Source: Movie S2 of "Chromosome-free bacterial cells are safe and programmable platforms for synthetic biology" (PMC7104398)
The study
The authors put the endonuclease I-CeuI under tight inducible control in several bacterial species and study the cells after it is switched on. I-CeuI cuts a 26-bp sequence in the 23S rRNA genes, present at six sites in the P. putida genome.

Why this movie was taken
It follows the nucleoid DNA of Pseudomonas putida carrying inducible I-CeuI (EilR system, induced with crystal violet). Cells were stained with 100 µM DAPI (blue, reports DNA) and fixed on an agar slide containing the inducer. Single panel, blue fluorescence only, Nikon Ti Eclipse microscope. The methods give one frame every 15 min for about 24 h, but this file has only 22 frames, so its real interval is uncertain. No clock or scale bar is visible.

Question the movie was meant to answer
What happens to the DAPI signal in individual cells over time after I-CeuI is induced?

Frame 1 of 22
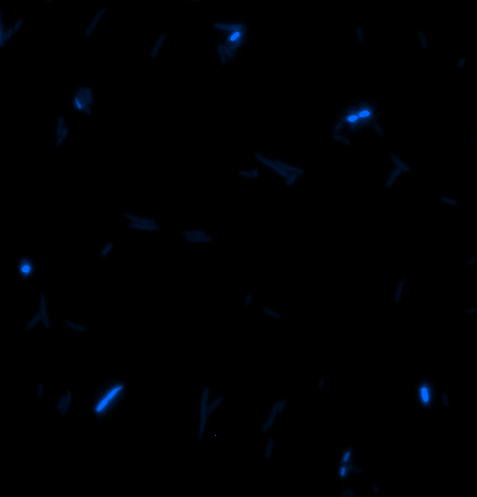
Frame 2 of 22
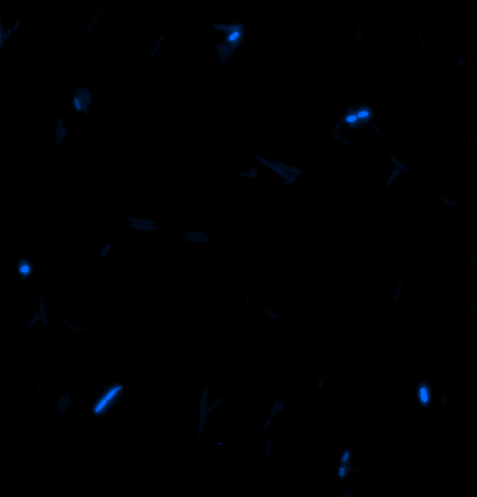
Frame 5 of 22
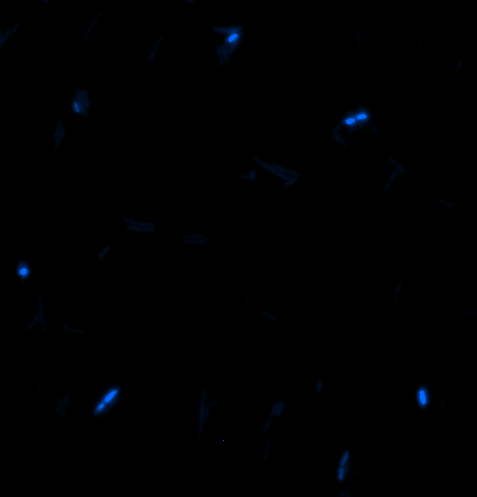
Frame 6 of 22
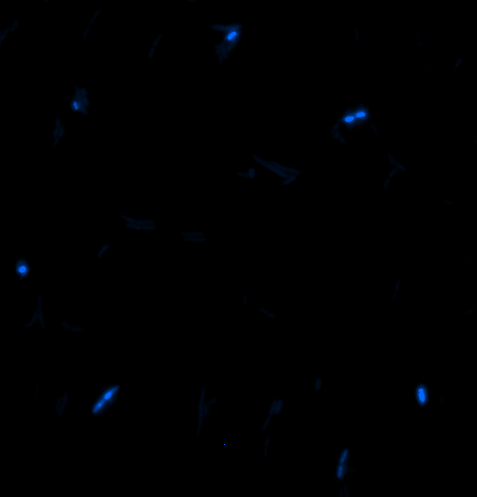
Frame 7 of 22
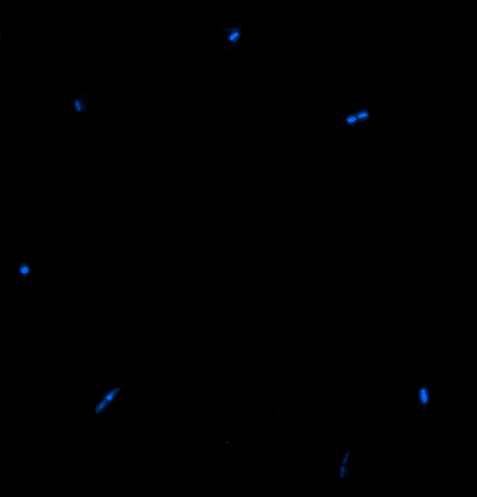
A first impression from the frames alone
Two halves of one rod collapse one frame apart, each toward the shared mid-cell boundary. Seen: both lobes keep their form through frame 4. One then shrinks to a focus beside the mid-cell gap at frame 5, and its sister shrinks to a focus on its own side of the gap by frames 6-7. In each half, dim signal is left out to the pole. The near mirror-image arrangement is not explained by passive loss of dye. Established: in many bacteria the replication terminus lies near the division site late in the cycle, and rRNA operons tend to lie toward the origin. Inference: cuts may free origin-side DNA while a large terminus-side fragment stays tethered near the septum. The one-frame delay suggests separate compartments with different enzyme levels or cut timing. Only one rod shows it.

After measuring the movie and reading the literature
Two halves of one cell condense in turn
In one long bacterium, after a DNA-cutting enzyme was induced, the stained DNA in one half drew in towards a spot and the other half followed one frame later; the spots lay partway along each half, not against the division site, and one soon vanished.

The deciding tests cannot be run here: there is no uncut P. putida movie, no labelled locus and no membrane dye. What follows is a description of one rod, 1 of 7 bright objects and 1 of 3 two-lobed ones.

That rod starts with two DAPI lobes either side of a mid-cell notch. The first reader saw the lobes collapse one frame apart, each to a focus against the notch, and proposed a terminus fragment tethered at the septum.

The timing is real. From frame 4 to 5 the lower half loses 37% while the upper gains 10%; the upper loses 19% one frame later. Halves of four other bright objects change by 0-6%. Panels in Fig. S3a match 15 min per frame. The notch persists and the halves end differently: the lower peak is lost by frame 8, the upper lasts to frame 22. Separate compartments would explain this but are not shown.

Several measurements cut the other way. The lower half rebounds 10% at frame 6 and its peak gains no contrast over the gap; lobes are clipped; frame 5 has a stage jump. The lower event is thus less clean than the upper.

The placement is overstated. Peaks lie 5-6.5 px from the notch, about 0.3-0.45 of the way to the pole, and the lower drifts poleward. In the other condensing P. putida cell, foci move outward. One E. coli I-CeuI+ filament condenses into about six foci along its length, while another does the reverse, foci smearing out. A septum tether is not needed.

The likeliest description is nucleoid condensation in a damaged or dying cell, out of step in two nucleoids. E. coli under ciprofloxacin compacts first at quarter positions, then beside the septum when one is present (PMC12462666). I-CeuI as trigger is untested: DAPI, light or membrane failure remain open. The rod's fourfold rebrightening and another cell's sudden 1.78-fold rise show that DAPI here does not simply track DNA. The E. coli control shows no collapse by eye, but is another species.

At frame 7 the whole field loses a constant 28 counts at slope 0.99. The paper's P. putida curve drops at the same time, so part of that drop may be offset (inference).

The passages read report only gradual DAPI loss. Half-by-half collapse is visible but undescribed, in one cell, and close to known damage-induced compaction. Interest is low.

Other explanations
1. Terminus-side fragment tethered at the septum, the first reader's reading (0.03). No locus labelled. For: both peaks lie on the gap side of each half's middle, equidistant; the terminus of most bacteria is at mid-cell at division (abstract, PMC4177673). Against: peaks are 5-6.5 px away and the lower drifts poleward and is lost; in the bottom cell foci move outward, -4.5/+5 at frame 7 to -6.5/+7 at frame 14; E. coli foci are spread along the filament. Two positions in one cell cannot test placement: both below 0.46 of the half would happen by chance about 1 in 5 (inference).
2. Cell death, permeability, DAPI or light toxicity as trigger (0.4; overlaps with the description above). For: bright cells are few among many faint ones, suggesting permeable cells; the rod rebrightens about fourfold, 37 to 143, frames 10-12, and the left cell jumps 1.78-fold at frame 8, neither of which is simple DNA loss, though offset changes contribute. Against: round, right and pair fade without collapse; the E. coli control shows no collapse by eye.
3. Display, focus, tilt or drift artefact (0.1 for the collapse). For: clipping; stage jump at frame 5; lower half falls as the upper rises, then partly recovers, as a tilt or focus change in this rod could give. Against: other cells keep form and brightness at frames 4-6, and the changed shape persists. The black-level step explains much of the dimming at frame 7, not the earlier collapse.
4. Different enzyme level or cut timing in the two halves (untested; 0.25 as cause of the delay). Chance delay would look the same.

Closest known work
Nearest opened: PMC12462666 (passages). E. coli with ciprofloxacin compacts DNA at quarter positions, then at mid-cell, or periseptally when a septum blocks merging; RecN and RecA needed. It also cites earlier compaction after other genotoxic agents, including I-SceI-induced damage. Same: nucleoid halves compact and a septum keeps them apart. Differs: species, break type, population data, no DNA loss, foci do move to the septum. Left as new: only the one-frame delay between halves with later loss, in one P. putida rod.
PMC4177673 (abstract and reference hits only): terminus at mid-cell in most bacteria; no cutting.
PMC7104398 (source, passages opened): gradual DAPI loss only.
Not opened, search result only: PMC6959608 (repairable break perturbs division and chromosome dynamics); PMC5862497 (terminus DNA lost after breakage at division in recBC mutants); PMC9638926 (nucleoid releases little DNA after over 100 breaks).

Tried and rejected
Field-wide bleaching or drift as cause: rejected by per-half ratios in four other objects. Frame 7 step as cause: rejected, both collapses precede it. Inward focus movement in the other two-lobed P. putida cells: 0 of 2; pair roughly fixed (lower-side peak -6.0 to -7.5, other settling at +4.5), bottom cell outward. R. eutropha (8 two-peaked cells listed of 10): most keep peaks within about 0.75 px over 49 frames, but they were lobed at frame 1, so this is weak evidence. The two-peak detector found no cells in sm01A or sm01B and is uninformative there; those were judged by eye. First profile run failed for frames 7-12 because of a wrong reference box; redone. sm04 decoded, not viewed. No tool calls were left for further tests at revision. Corrected from the first draft: the repeat count, and the statement that other bright cells just fade (the left cell brightens, the bottom cell condenses).

